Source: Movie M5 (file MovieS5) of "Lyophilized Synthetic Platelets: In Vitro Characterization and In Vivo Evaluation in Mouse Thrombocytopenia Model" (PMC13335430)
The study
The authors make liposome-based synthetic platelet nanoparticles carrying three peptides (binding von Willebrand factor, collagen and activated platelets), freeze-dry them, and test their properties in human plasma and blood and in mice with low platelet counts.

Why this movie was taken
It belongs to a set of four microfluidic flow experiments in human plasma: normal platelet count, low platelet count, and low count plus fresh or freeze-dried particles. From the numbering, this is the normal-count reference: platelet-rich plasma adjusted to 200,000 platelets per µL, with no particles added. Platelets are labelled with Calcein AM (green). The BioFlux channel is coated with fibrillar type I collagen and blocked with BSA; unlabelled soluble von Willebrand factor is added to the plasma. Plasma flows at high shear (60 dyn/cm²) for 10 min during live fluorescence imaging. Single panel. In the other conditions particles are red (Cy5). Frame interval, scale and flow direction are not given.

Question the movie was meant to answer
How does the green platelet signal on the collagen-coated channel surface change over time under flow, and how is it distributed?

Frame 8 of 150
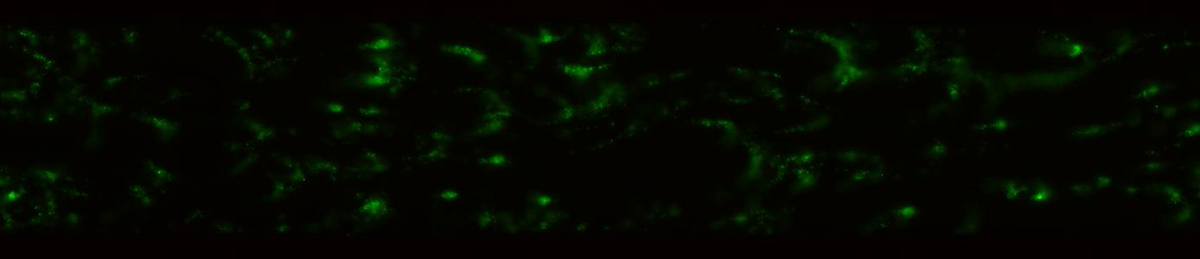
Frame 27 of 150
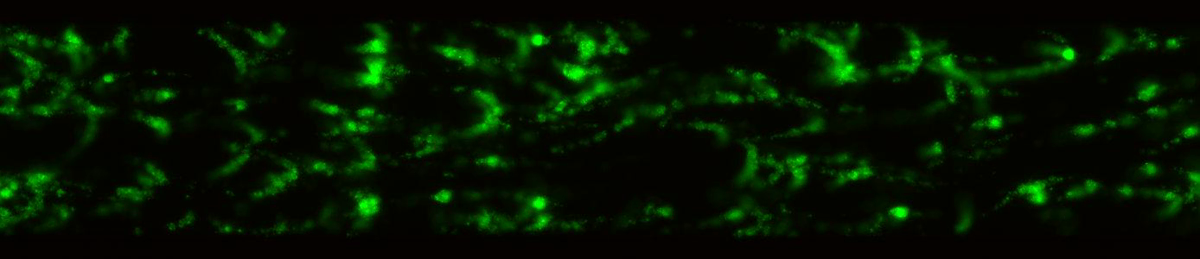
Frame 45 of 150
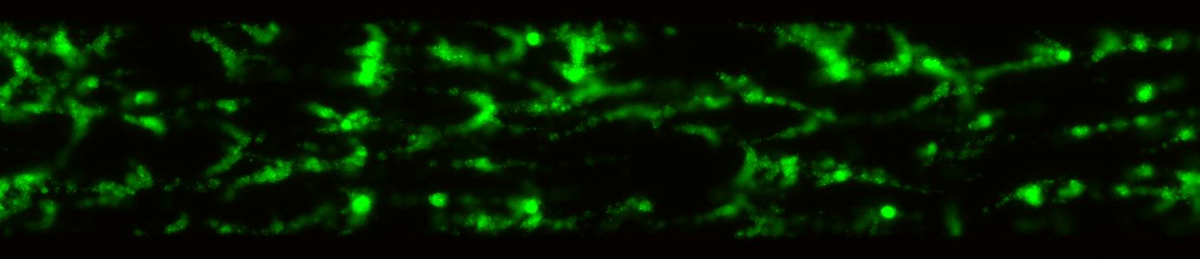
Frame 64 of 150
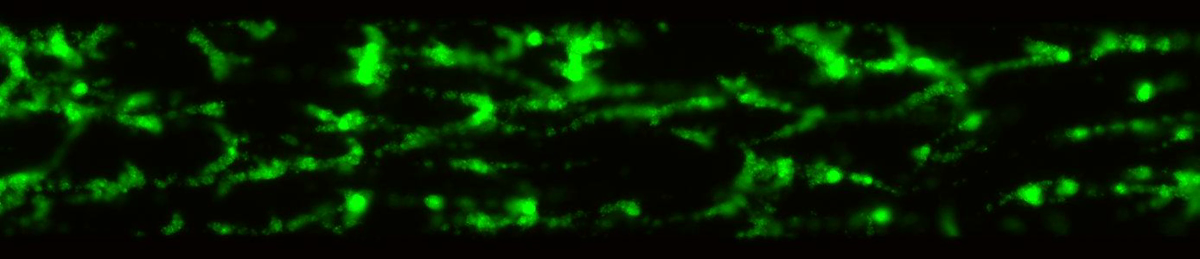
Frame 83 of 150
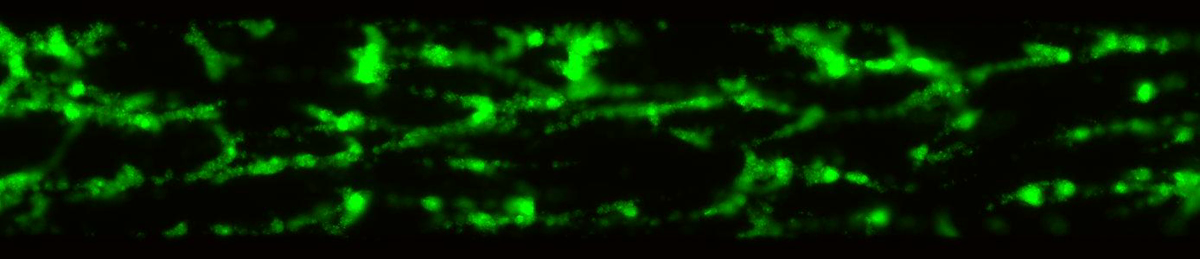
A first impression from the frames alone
Nearly the whole network creeps one way by unequal amounts, then stops. Seen: deposits shift in the same direction along the channel by different distances while a few large masses hardly move, and the shift has mostly faded by about frame 83. Stationary masses argue against field drift. Inference: platelets contract toward firm anchors, or flow drags yielding attachments. Known: platelets contract through actomyosin coupled to αIIbβ3. A directional bias is not expected from contraction alone, so an asymmetry of anchoring, perhaps firm upstream ends and loose downstream tails, may set the direction.

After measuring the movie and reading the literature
Platelet deposits creep one way, then stop
In one movie of flowing human plasma, nearly every tracked patch of platelets on collagen slid the same way along the channel by very different distances and then halted while still brightening; whether platelet contraction or the flow moves them, and whether the slide is upstream, was not tested.

What was not tested comes first. No movie here has a myosin inhibitor, stopped flow or reversed flow, and M5's own flow direction could not be measured: 7 linked fast tracks went left and 6 right. Cause and direction relative to flow are inferences.

The motion itself is real. In M5, about 319 of 321 tracked patches (99%) end left of their start; the median shift is 20 px by frame 82, with a 10-90% range of 9 to 37 px. Patches overlap and come from one channel. Speed peaks near frame 31 and the median is almost still after frame 100, although the fastest patches creep on, while fluorescence still rises. Strands converge onto less mobile masses at their left, so drift of the field cannot be the whole cause, though several px could be. The reader's claim that large masses are the stationary ones is weakly supported.

Contraction predicts gathering, drag predicts stretching. Neighbouring patches come slightly closer, across the channel (61% of 482 pairs) and along it (58% of 804), but some 40% separate. A looped strand straightens as its tip retreats. Without platelets, M3 shows no comparable creep, but it also lacks large deposits that flow could drag.

Other movies are mixed. M6 creeps left more slowly, partly perhaps by drift; M9 weakly; M7 and M8 shift right, on few surviving patches. Fast spots favour rightward flow in M7 (165:88) and M8 (104:34), and in M6 at one threshold (30:14) but not another (51:49); VWF lies to the right of particles in M3. If M5 shared that flow, its creep is upstream. Yet by the same reasoning M7 and M8 shift downstream. I put upstream at about even.

I favour contraction of platelets on slack fibres drawing deposits to firmer anchors, at about one in two; drag on yielding attachments stays at about one in three. The anchoring idea is compatible with the data but untested.

The paper's Fig. 4 shows endpoints and coverage only, and the passages and legends read do not mention motion. The nearest opened paper, PMC9192180, measures shortening of platelet deposits on collagen after flow stops. What remains new is a one-way, unequal creep during high shear that halts while deposition continues. A recorded flow direction, then low-dose blebbistatin or reversed flow, would settle it.

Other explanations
1. Flow drag on yielding attachments or slack fibres, creep downstream (about 35%). For: nearly all patches move one way; stopping fits tethers going taut; M7 and M8 shift the same way as their fast movers; the U-shaped strands with arms pointing left could be fibres hooked at the right and trailing. Against: indirect cues that flow runs right, net shortening rather than stretching, though weak. Missing test: recorded flow direction.
2. Stage or channel drift as the whole effect (under 3%); as a component of several px (about 30%). Against the whole: 27-px spread between 10th and 90th percentiles, converging strands. For a component: M6 landmark moves about -6 px, M8 moves almost uniformly right.
3. Apparent motion from growth on the left side (about 10%). Against: bead texture and whole strands move together.
4. Splice, saturation or focus artefact (under 3%): frame differences show no isolated jump, saturation about 1%.

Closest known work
Nearest, passages opened: PMC9192180. Whole-blood platelet deposits formed on collagen at 100/s shorten along the flow axis between 7.5 and 15 min, and ADP/TXA2 inhibitors reduce it. Same: contraction of wall-adherent deposits on collagen. Differs: measured after flow stops, low shear, and as change of length, not as one-way displacement.
PMC10877441, passages opened: blebbistatin cuts platelet traction; low dose does not change translocation on VWF under shear. Same: contractility. Differs: no creep of collagen-bound deposits in the passages read.
PMC6499828, opening lines only, not opened: clot stiffening and contraction under shear in a microclot array. Differs: a mechanical-sensing array, not fibre-bound deposits on a channel wall.
Left as new: unequal one-way displacement of platelet deposits during continuous high shear that halts while deposition continues. Searches listed no such report, but only titles and openings of open papers were seen.

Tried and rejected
Against or uninformative: fast-mover linking in M5 gave 7 left, 6 right at one threshold and 3:3 at another, with false links to creeping beads; M6's right bias (30:14) vanished at a lower threshold (49 left, 51 right); permuted-time linking still gave 36:50 in M7 and 11:13 in M8, so part of those counts is chance. An earlier three-frame count gave M6 more left than right movers above 32 px per frame (8:5) and no bias in M7 or M8 beyond its null there. Residual cross-correlation for flow direction is dominated by slow creep in M5. No large-scale strain: global slope of displacement along x about 0.003. Displacement does not depend on later brightness or distance from the channel centre. In M6, one landmark was too faint and erratic. One script returned nothing and was rerun in parts (then 24, 25 and 32); one had a syntax error.

